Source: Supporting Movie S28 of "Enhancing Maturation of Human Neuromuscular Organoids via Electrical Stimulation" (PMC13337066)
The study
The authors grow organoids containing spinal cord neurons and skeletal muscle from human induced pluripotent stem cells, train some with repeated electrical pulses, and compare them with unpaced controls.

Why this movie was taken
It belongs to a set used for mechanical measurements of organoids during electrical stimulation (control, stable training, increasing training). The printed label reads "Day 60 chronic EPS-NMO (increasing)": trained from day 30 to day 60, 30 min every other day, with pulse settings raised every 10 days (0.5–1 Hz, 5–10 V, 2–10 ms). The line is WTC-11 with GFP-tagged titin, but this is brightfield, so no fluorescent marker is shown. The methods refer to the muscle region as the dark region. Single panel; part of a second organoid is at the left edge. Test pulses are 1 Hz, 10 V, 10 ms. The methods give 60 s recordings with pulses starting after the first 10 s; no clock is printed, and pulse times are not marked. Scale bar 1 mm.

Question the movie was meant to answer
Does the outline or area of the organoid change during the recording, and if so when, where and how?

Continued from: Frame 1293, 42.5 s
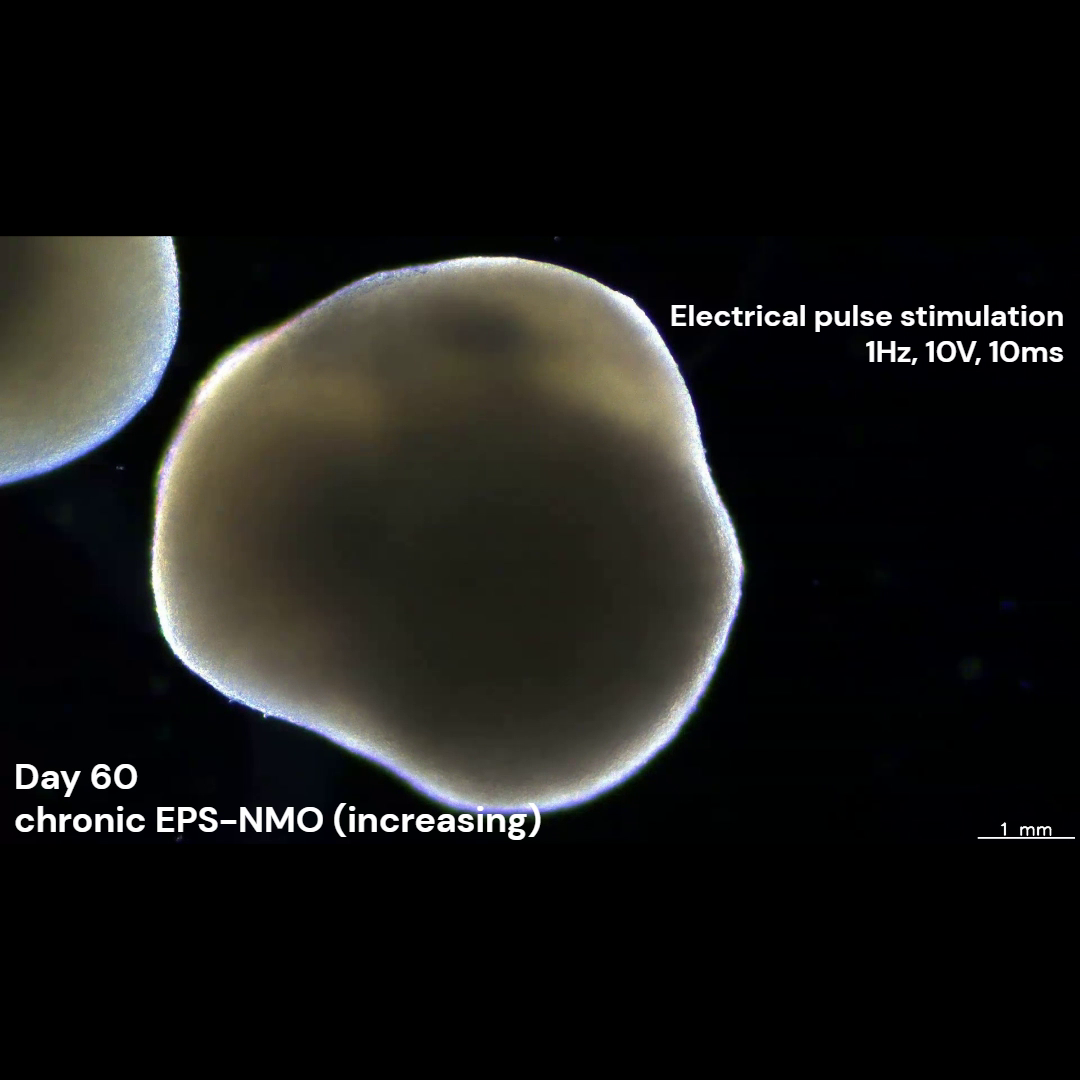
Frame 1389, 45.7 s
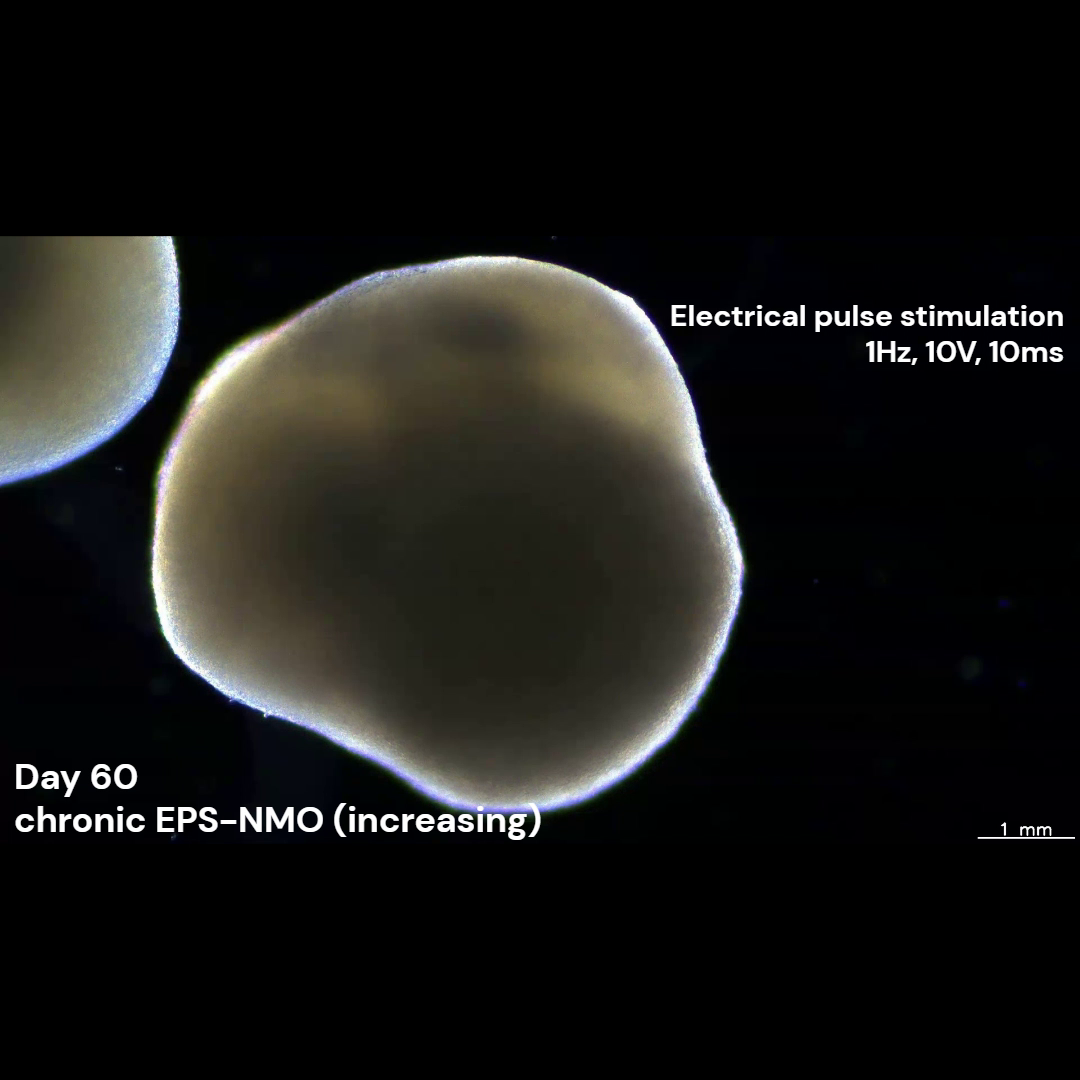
The muscle twitches three more times, at 42.7, 43.7 and 44.6 s, and is relaxed at 45.7 s as the next beat is due. The right-hand indentation is drawn in by about 26 micrometres and the lower-right rim moves out by about 24 on each beat, unchanged from the preceding interval.

The upper-left shoulder continues to creep outward between beats, now about 15 micrometres beyond its unstimulated position, although it is still tugged inward by about 17 on each pulse. Beat and creep are therefore separate: the fibres contract and relax each second while the organoid slowly rolls or its tissue yields. Calcium or voltage imaging would be needed to show which cells each pulse excites first.

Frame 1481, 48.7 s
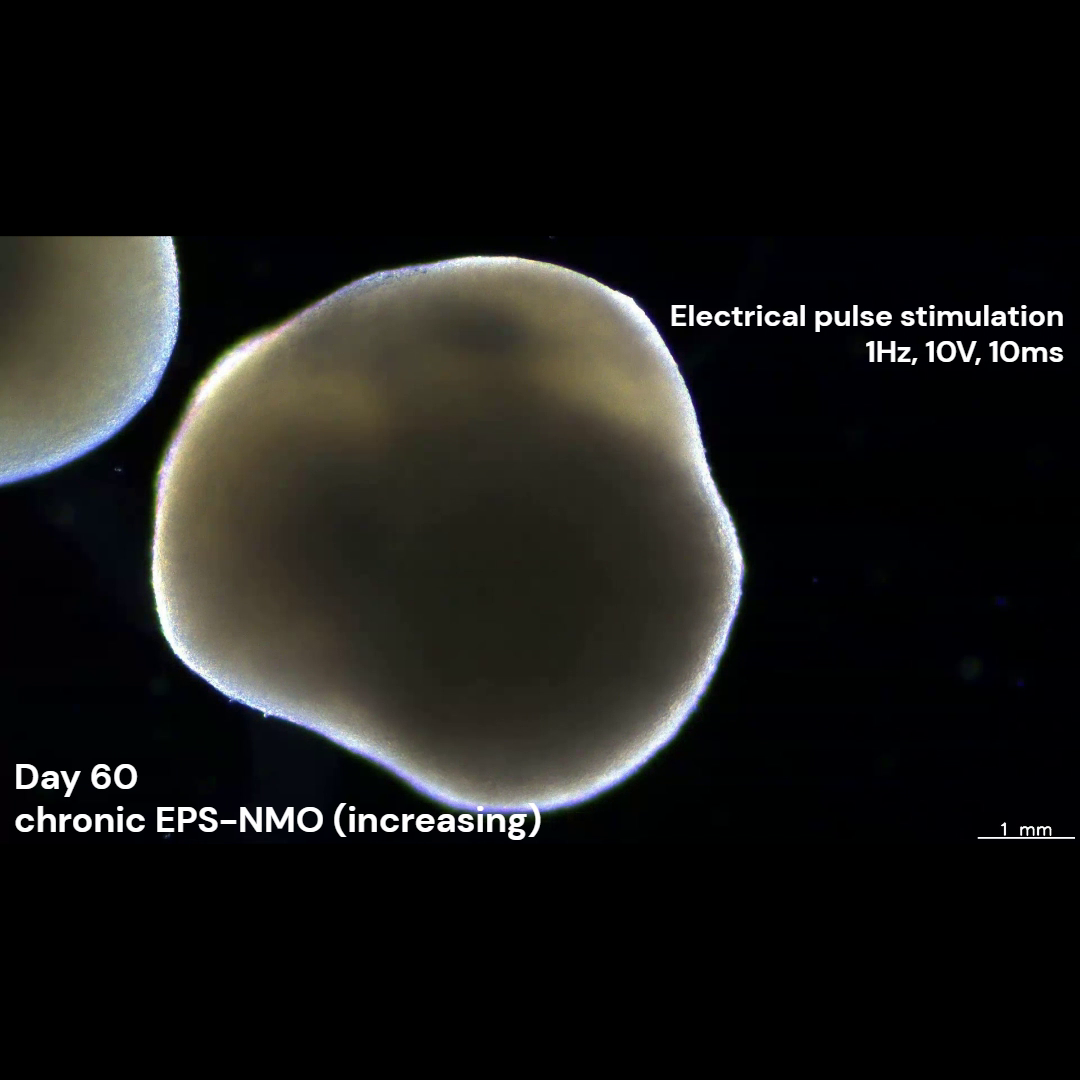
The muscle makes three further twitches, at 45.6, 46.7 and 47.6 s, and is relaxed at 48.7 s. The right-hand indentation moves in by about 24 micrometres and the lower-right rim out by about 27, so the response persists at nearly the size seen since 40 s.

Nearly forty pulses have been answered without a missed beat. The movement at the right-hand indentation is about one-third smaller than between 13 and 20 s, a gentle decline and not a collapse, and no lasting tone has built up. At 1 Hz the muscle thus has time to relax and recover most of its shortening, though some loss of calcium release, excitability or coupling to the rim is possible.

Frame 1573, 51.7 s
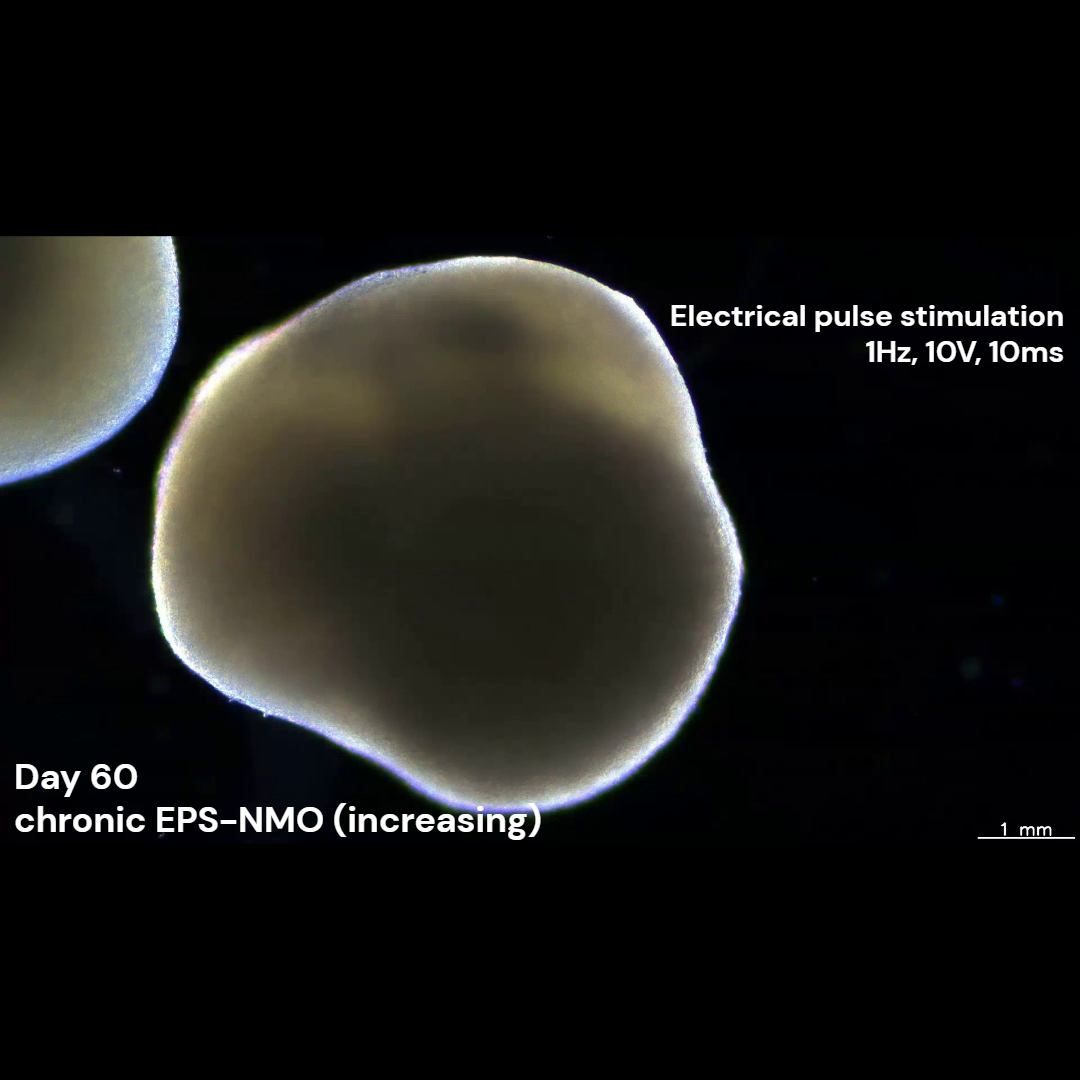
The muscle keeps beating with the pacing: twitches begin at 48.7, 49.7 and 50.6 s, and at 51.7 s the tissue has relaxed and the next beat is about to begin. Each draws the right-hand indentation in by about 26 micrometres, pulls the upper-left shoulder in by nearly 20 and pushes the lower-right rim out by about 26.

Neither the size nor the pattern has changed since the last interval, so no new region has been recruited and none has dropped out. The steadiness argues that the same fibres respond each time, but it does not show whether they are driven by motor axons or directly by the field.

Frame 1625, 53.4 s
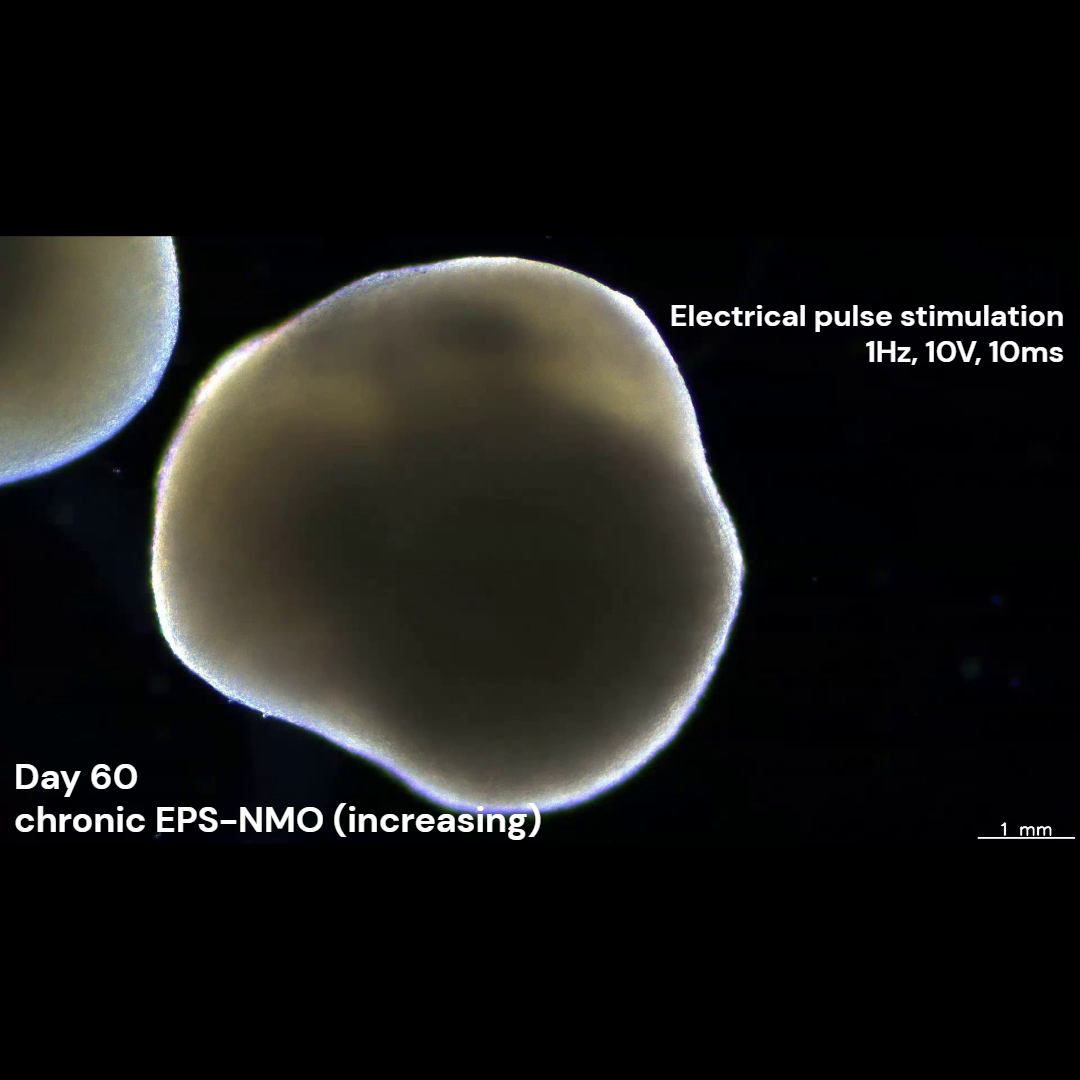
The muscle twitches at 51.7 and 52.6 s and is nearly relaxed at 53.4 s. The right-hand indentation is drawn in by about 22 micrometres and the lower-right rim moves out by about 24, slightly less than in the last interval but within the variation from beat to beat.

The sequence still shows separate twitches with full return between them, and therefore no summation of force. After more than forty beats the muscle has not become unresponsive, which sets a lower limit on its endurance at this rate.

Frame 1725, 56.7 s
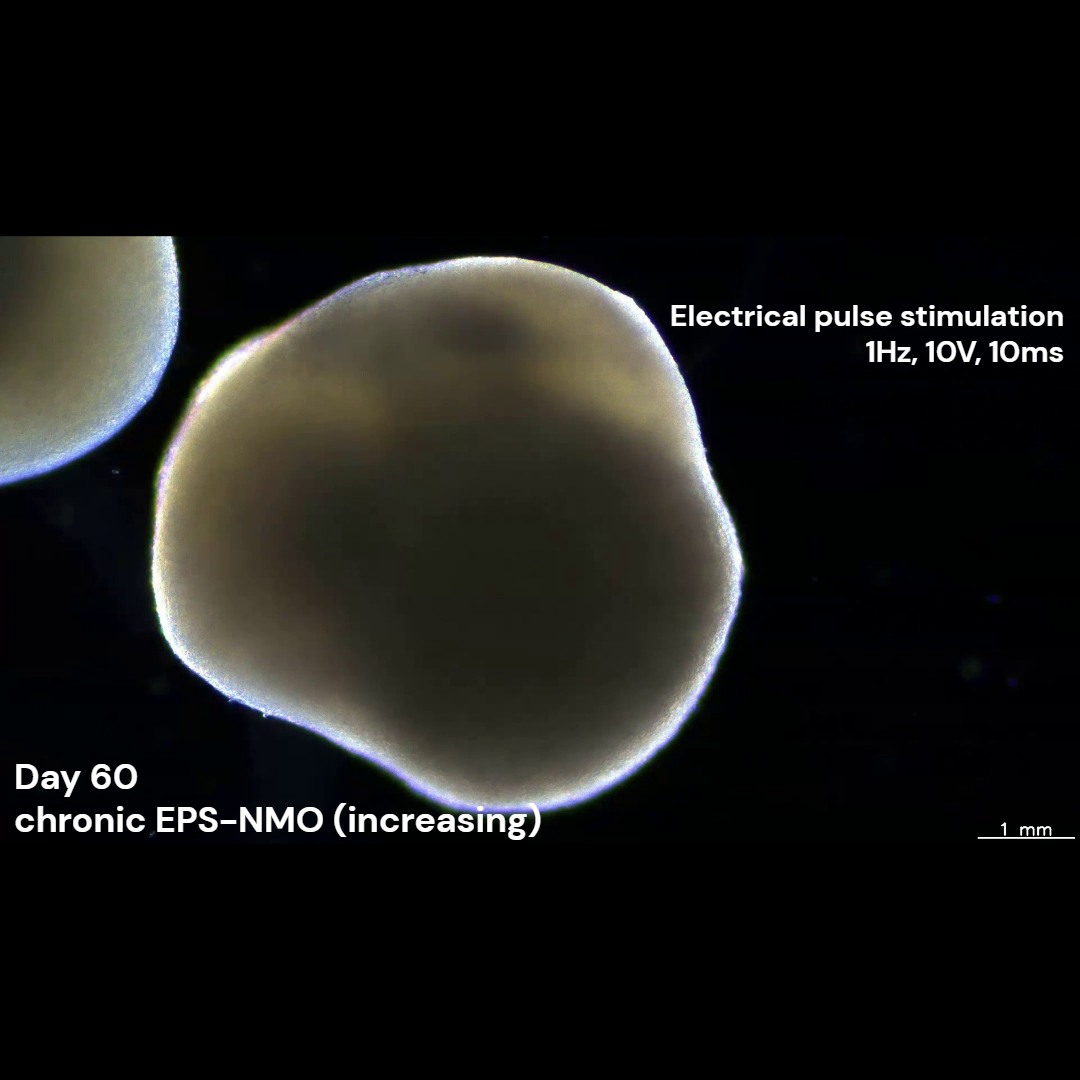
The muscle continues to twitch once a second, at 53.7, 54.7 and 55.6 s, and is relaxed at 56.7 s as another beat starts. The right-hand indentation moves in by about 27 micrometres and the lower-right rim out by about 23. The lower-left rim bulges by about 11, half its movement in the first seconds of pacing.

The right-hand indentation now relaxes to about 30 micrometres inside its unstimulated position, compared with about 40 earlier, and the upper-left shoulder is also moving back toward its starting place. This partial return, with beats of unchanged size, fits slow resettling of the organoid or easing of residual tone; the outline does not decide between them. It does argue against a growing contracture.

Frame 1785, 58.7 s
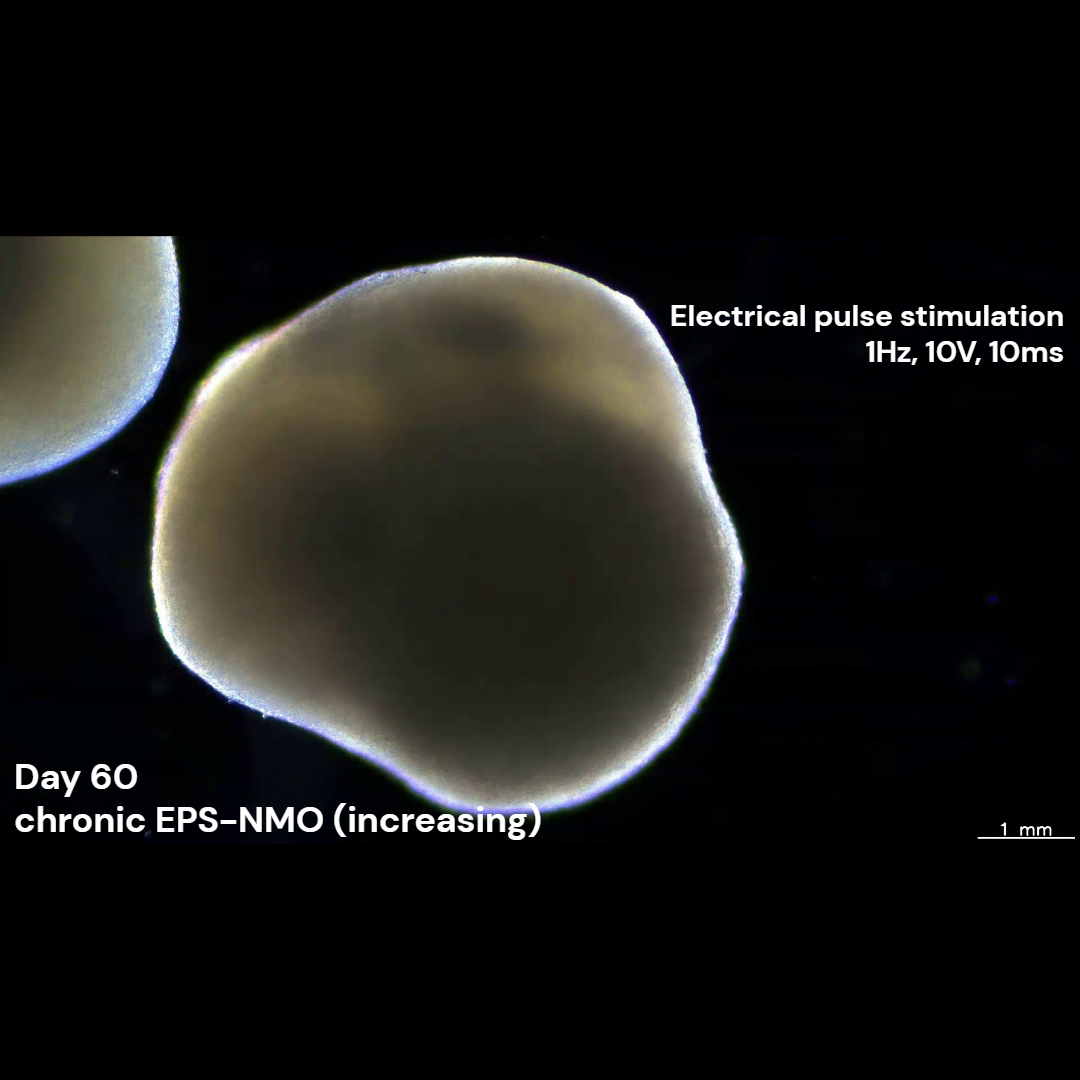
The muscle twitches at 56.7 and 57.6 s, and at 58.7 s a fiftieth twitch is already rising, with the right-hand indentation moving in and the lower-right rim moving out. The flattening in the last tenths of a second is the start of this beat. Complete beats in this interval move these edges by about 25 micrometres.

About fifty pulses have therefore given about fifty contractions, each too small to change overall size but clear in shape. The muscle has been captured at 1 Hz with only a modest decline in movement. Because a single trained organoid is seen, neither its endurance nor the size of its twitch can be credited to training without matched unpaced controls.

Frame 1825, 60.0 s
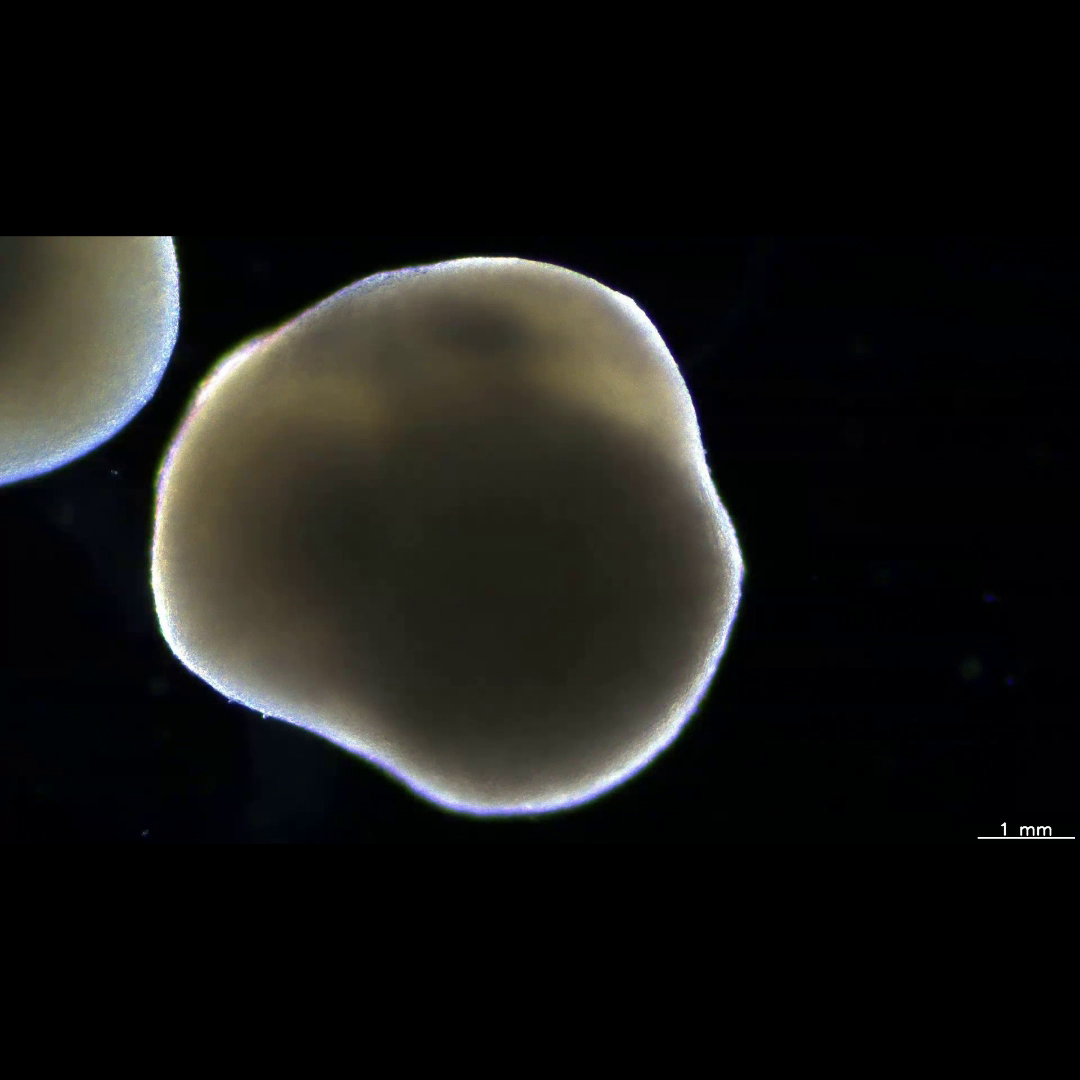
The muscle completes its fiftieth twitch and makes a fifty-first, starting at about 59.6 s; at 60.0 s it is partway through relaxing, so the recording ends during a beat and not at rest. The right-hand indentation is drawn in by about 26 micrometres and the lower-right rim pushed out by about 20.

The stimulation caption and the organoid's label vanish together at about 59.6 s, just as this last twitch begins, so their loss looks like editing and cannot mark the end of pacing by itself. Too little follows to show whether the tissue would return to its unstimulated shape once pulses stop.

Overall, the muscle lies still for 10 s, then shortens on every pulse for the rest of the minute. The tissue tightens near the boundary of pale and dark regions and bulges toward the lower pole, while total area hardly changes.

